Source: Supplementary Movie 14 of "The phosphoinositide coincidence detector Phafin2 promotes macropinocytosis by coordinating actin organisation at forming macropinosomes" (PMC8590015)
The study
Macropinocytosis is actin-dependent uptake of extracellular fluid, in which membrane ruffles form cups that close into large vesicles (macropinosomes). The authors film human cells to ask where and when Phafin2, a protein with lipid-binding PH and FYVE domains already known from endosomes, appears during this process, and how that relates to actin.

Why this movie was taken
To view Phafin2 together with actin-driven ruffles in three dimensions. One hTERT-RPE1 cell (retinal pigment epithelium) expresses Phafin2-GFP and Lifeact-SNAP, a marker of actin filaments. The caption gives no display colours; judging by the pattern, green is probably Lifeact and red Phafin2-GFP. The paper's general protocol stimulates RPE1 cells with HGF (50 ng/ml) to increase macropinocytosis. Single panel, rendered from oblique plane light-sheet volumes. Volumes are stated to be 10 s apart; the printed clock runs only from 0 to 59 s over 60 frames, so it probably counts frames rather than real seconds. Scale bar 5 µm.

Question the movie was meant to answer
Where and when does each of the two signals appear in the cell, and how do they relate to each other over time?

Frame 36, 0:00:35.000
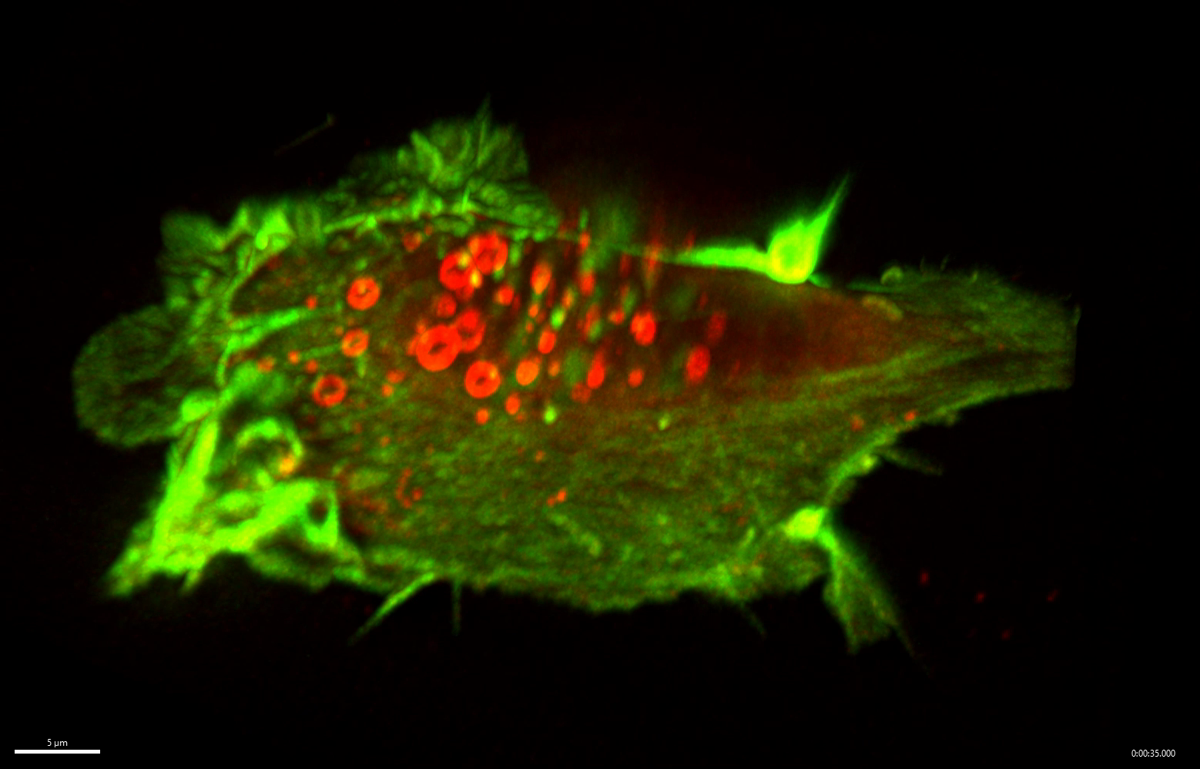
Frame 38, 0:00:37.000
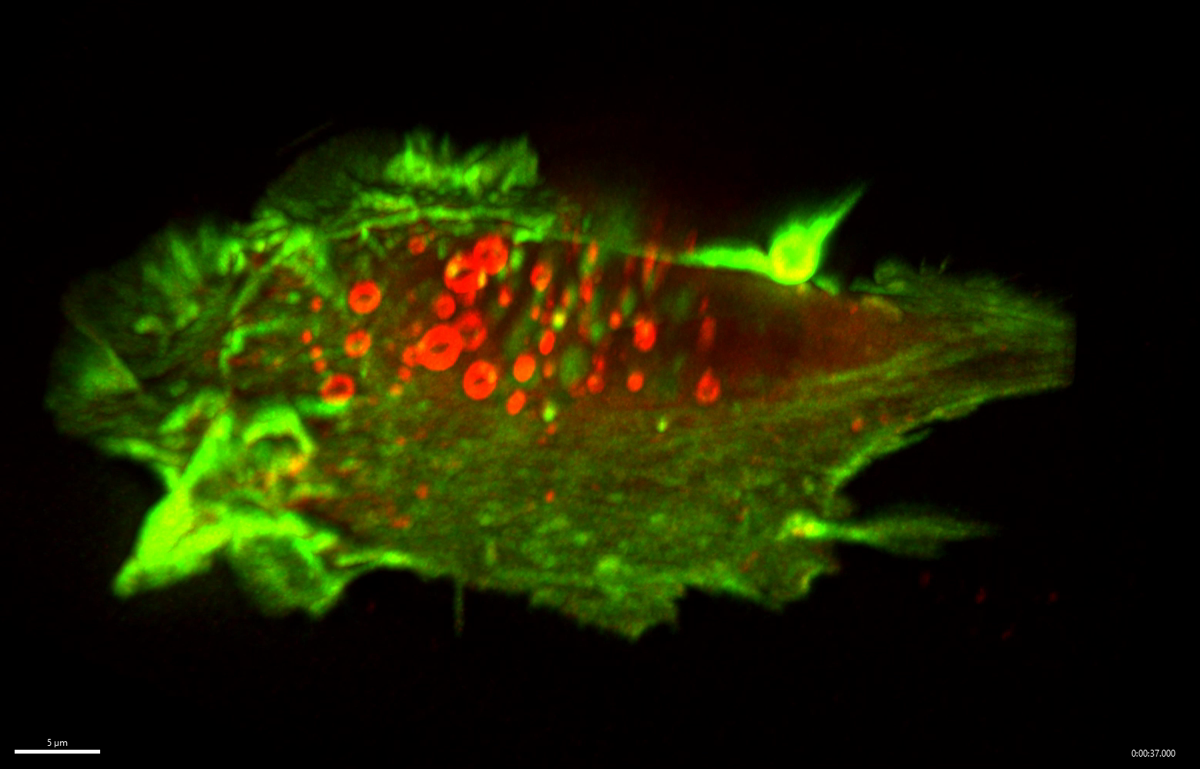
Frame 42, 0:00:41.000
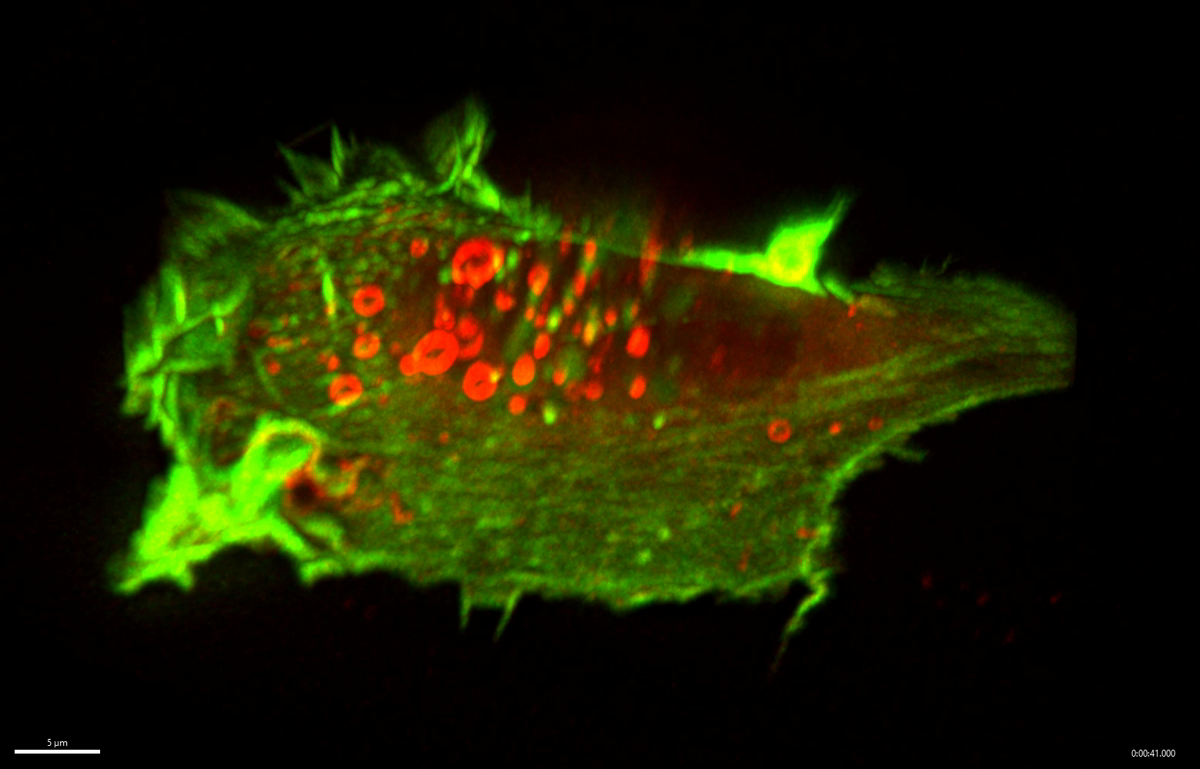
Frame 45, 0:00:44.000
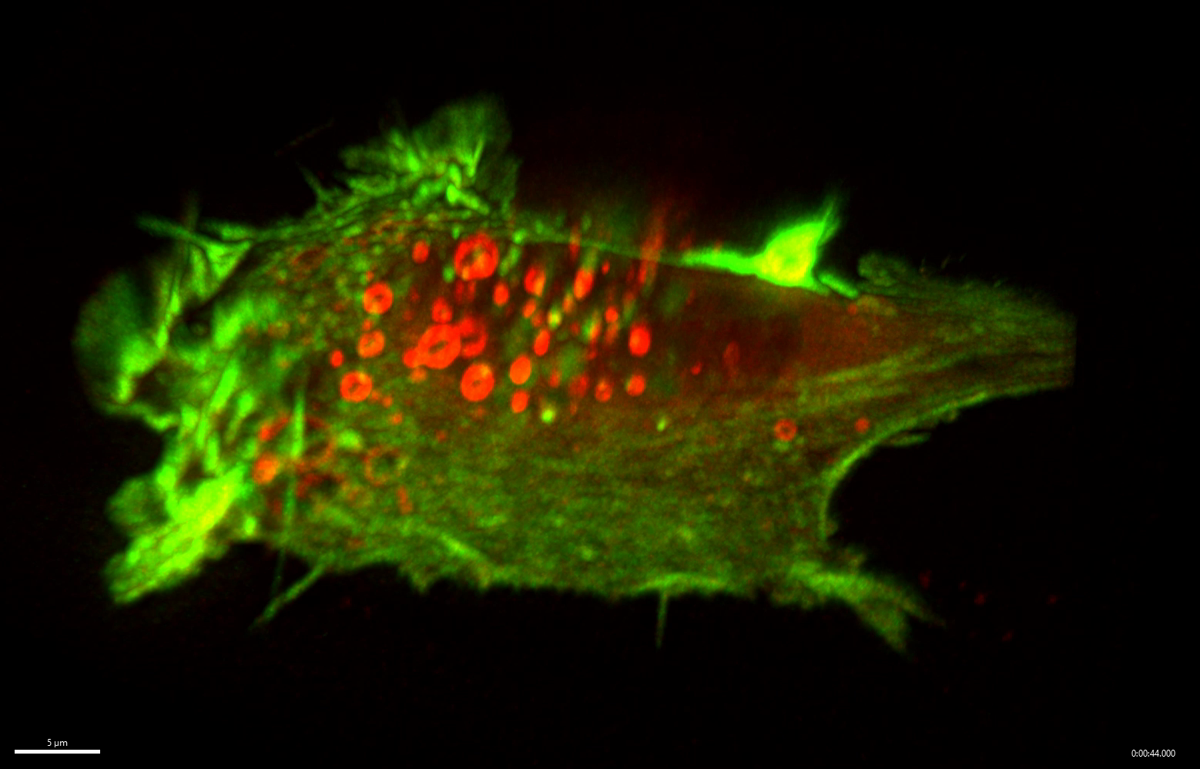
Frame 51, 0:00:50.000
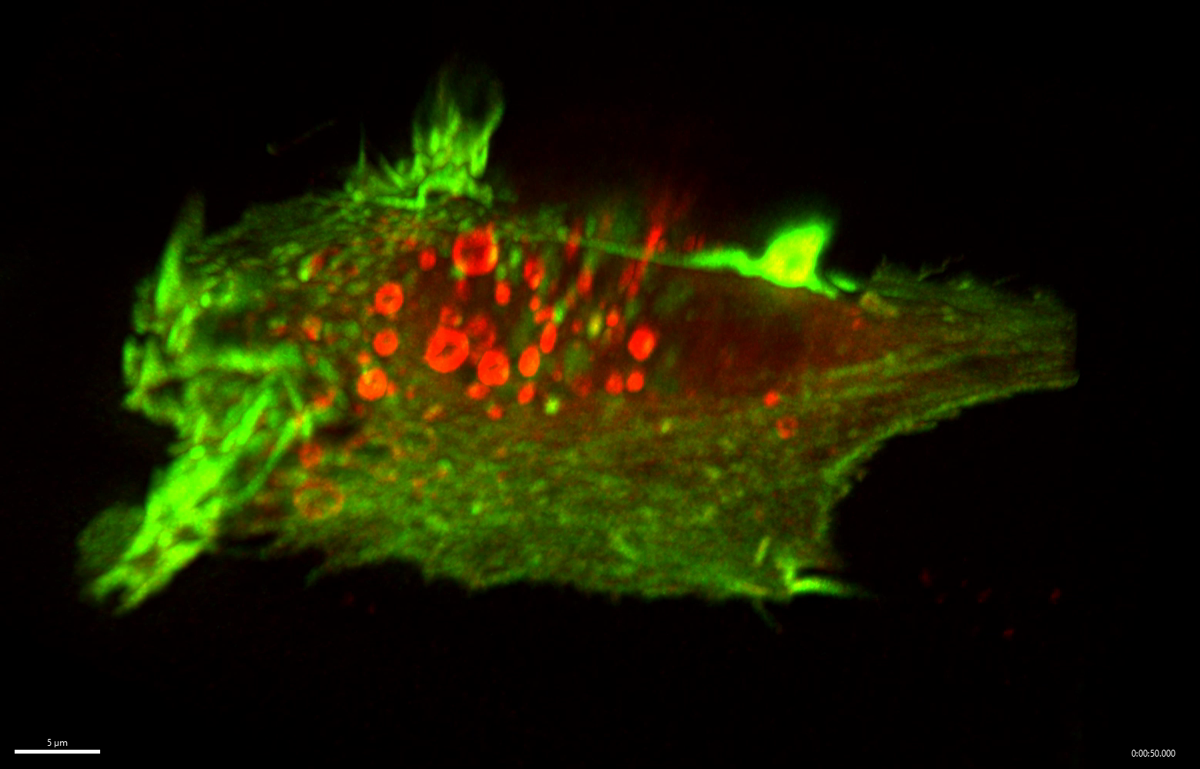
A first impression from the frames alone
Phafin2 arch seems to lie outside the Lifeact loop, the reverse of the expected layering. Seen: around frames 42-44 Phafin2 follows the outer, body-facing edge of the arch, while dense Lifeact lies inside it and a thick blade crosses the enclosed area. Known: if actin coats the cytosolic face of a macropinosome, membrane-bound Phafin2 should be level with that actin or on its lumen side. Inference: the inner actin may be a ruffle trapped in, or lying above, a larger compartment, rather than that compartment's own coat. The 'handover from actin to Phafin2' could then partly be a ruffle moving away. My notes read this as a simple cup and did not consider the layering.

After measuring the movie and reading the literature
Inside-out actin layering is an overlying ruffle
In the one event examined, a newly swallowed fluid vesicle seemed to carry actin on its inner side, but that actin is most likely a ruffle blade at another height seen through the vesicle, while the vesicle's own actin coat lies level with or slightly outside Phafin2.

The decisive test, orthogonal slices of the raw volumes with a lumen marker, cannot be run from this movie, so what follows rests on one event in one cell and a single rendered view, plus the paper's figure of the same moment.

A macropinosome's membrane faces the cytosol on its outside, so an actin coat should sit level with, or just outside, membrane-bound Phafin2. The first reader saw the reverse and suspected a ruffle trapped in, or lying above, a larger compartment.

The visual impression is real: in frames 42-44 dense Lifeact fills much of the area enclosed by the Phafin2 arch. But the arch's own actin is not shown to be inside. In frames 41-44 a separate Lifeact ridge, where one can be found, is level with or 0.1-0.3 um outside Phafin2; 5-11% of usable angles are inside. Only 27 and 19 of 67 angles are usable in frames 43-44. The sign there survives four channel shifts and three weights, but a fit freeing shift and offset is unstable and turns negative at frame 43, so the size of the offset is not established. None of three vesicles measured in Movies 15 and 16 shows Lifeact inside Phafin2.

The inner actin is mainly a blade that continues beyond the arch, about 2.5 um in frame 43 and 1.5 um in frame 44, so it is not enclosed. By frame 45 the thick blade has gone and the ring remains. Figure 6a at 150 s matches frame 44; there the blade follows the lower rim of a mostly dark ring. With ten landmarks, the blade tip moves about 3 um relative to the ring between the two views, and the blade's distance from the ring centre changes from 0.23 to 1.45 um. Landmark error reaches 1.23 um, so this supports a height difference without proving it.

Against this reading, the inner actin stops near the arch in frames 41-42, a faint strand is visible inside the ring in Figure 6a, and the lobe under the left limb remains unassigned.

So 'lying above' (or at least at another height) is supported; 'trapped in' is unlikely for the main blade. The handover is not merely a departing ruffle in this event: Phafin2 excess rises from 33 to 87 in frames 40-42 while arch Lifeact is near maximal, and the ridge then fades. The paper already reports coat loss as Phafin2 arrives. What remains is a caution about reading layers from a projection.

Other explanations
(a) A ruffle trapped in, or indenting, the compartment as a contributor: about 10%. For: inner actin stops near the arch in frames 41-42; left-limb lobe; faint strand in the Figure 6a ring. Against: the main blade passes beyond the ring and is displaced relative to it between views.
(b) Two membranes, Phafin2 on an outer and actin on an inner compartment: about 3%. Against: both signals share one ridge in frames 36-42 and one ring follows.
(c) Channel offset or delay as the whole cause: about 2%. Measured shift is 0.03-0.09 um, far too small for Lifeact filling the lumen; it could account for much of the small outward offset.
(d) Handover is only a ruffle leaving: not supported as the main cause in this event. Phafin2 excess rises from 33 to 87 in frames 40-42 while the arch's Lifeact is still near maximal, then that ridge fades. The blade does inflate area-based Lifeact at frames 43-44, and saturation prevents an exact decay curve.

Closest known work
PMC8590015 (source; opened by passages and Figure 6), the nearest: same event, same actin coat and coat loss; it does not comment on the apparent layering in the rendered movie. What is left as new is only a caution for reading this movie. PMC8236918 (CYRI-A; opened by passages): Lifeact accumulates at forming macropinosomes, overlaps with CYRI-A, then both fall; different protein and cells, and radial order is not addressed in those passages. PMC8355319 (lattice light-sheet; opened by passages, abstract): macropinosomes form by colliding ruffles in 3D, so overlapping ruffles are expected; no Phafin2. PMC8325962 (Phafin2-JIP4 tubules; abstract only): later stage.

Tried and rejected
Ellipse-fitted profiles gave unstable sectors and, at frames 43-44, a Lifeact maximum 0.5 um inside; replaced by angle-by-angle tracing. Whole-front phase correlation gave shifts up to about 2 px but is driven by differing content. Harmonic fit of shift plus offset: under-constrained, and its constant term turns negative at frame 43. Offsets in frames 45-46 not used: too few ridges. My first figure-to-movie comparison was a rotation matched by eye; replaced by the landmark fit. My first estimate of 3 um of blade beyond the ring was by eye; the measured value is about 2.5 um. Movie 15 frame 18 failed to fit.

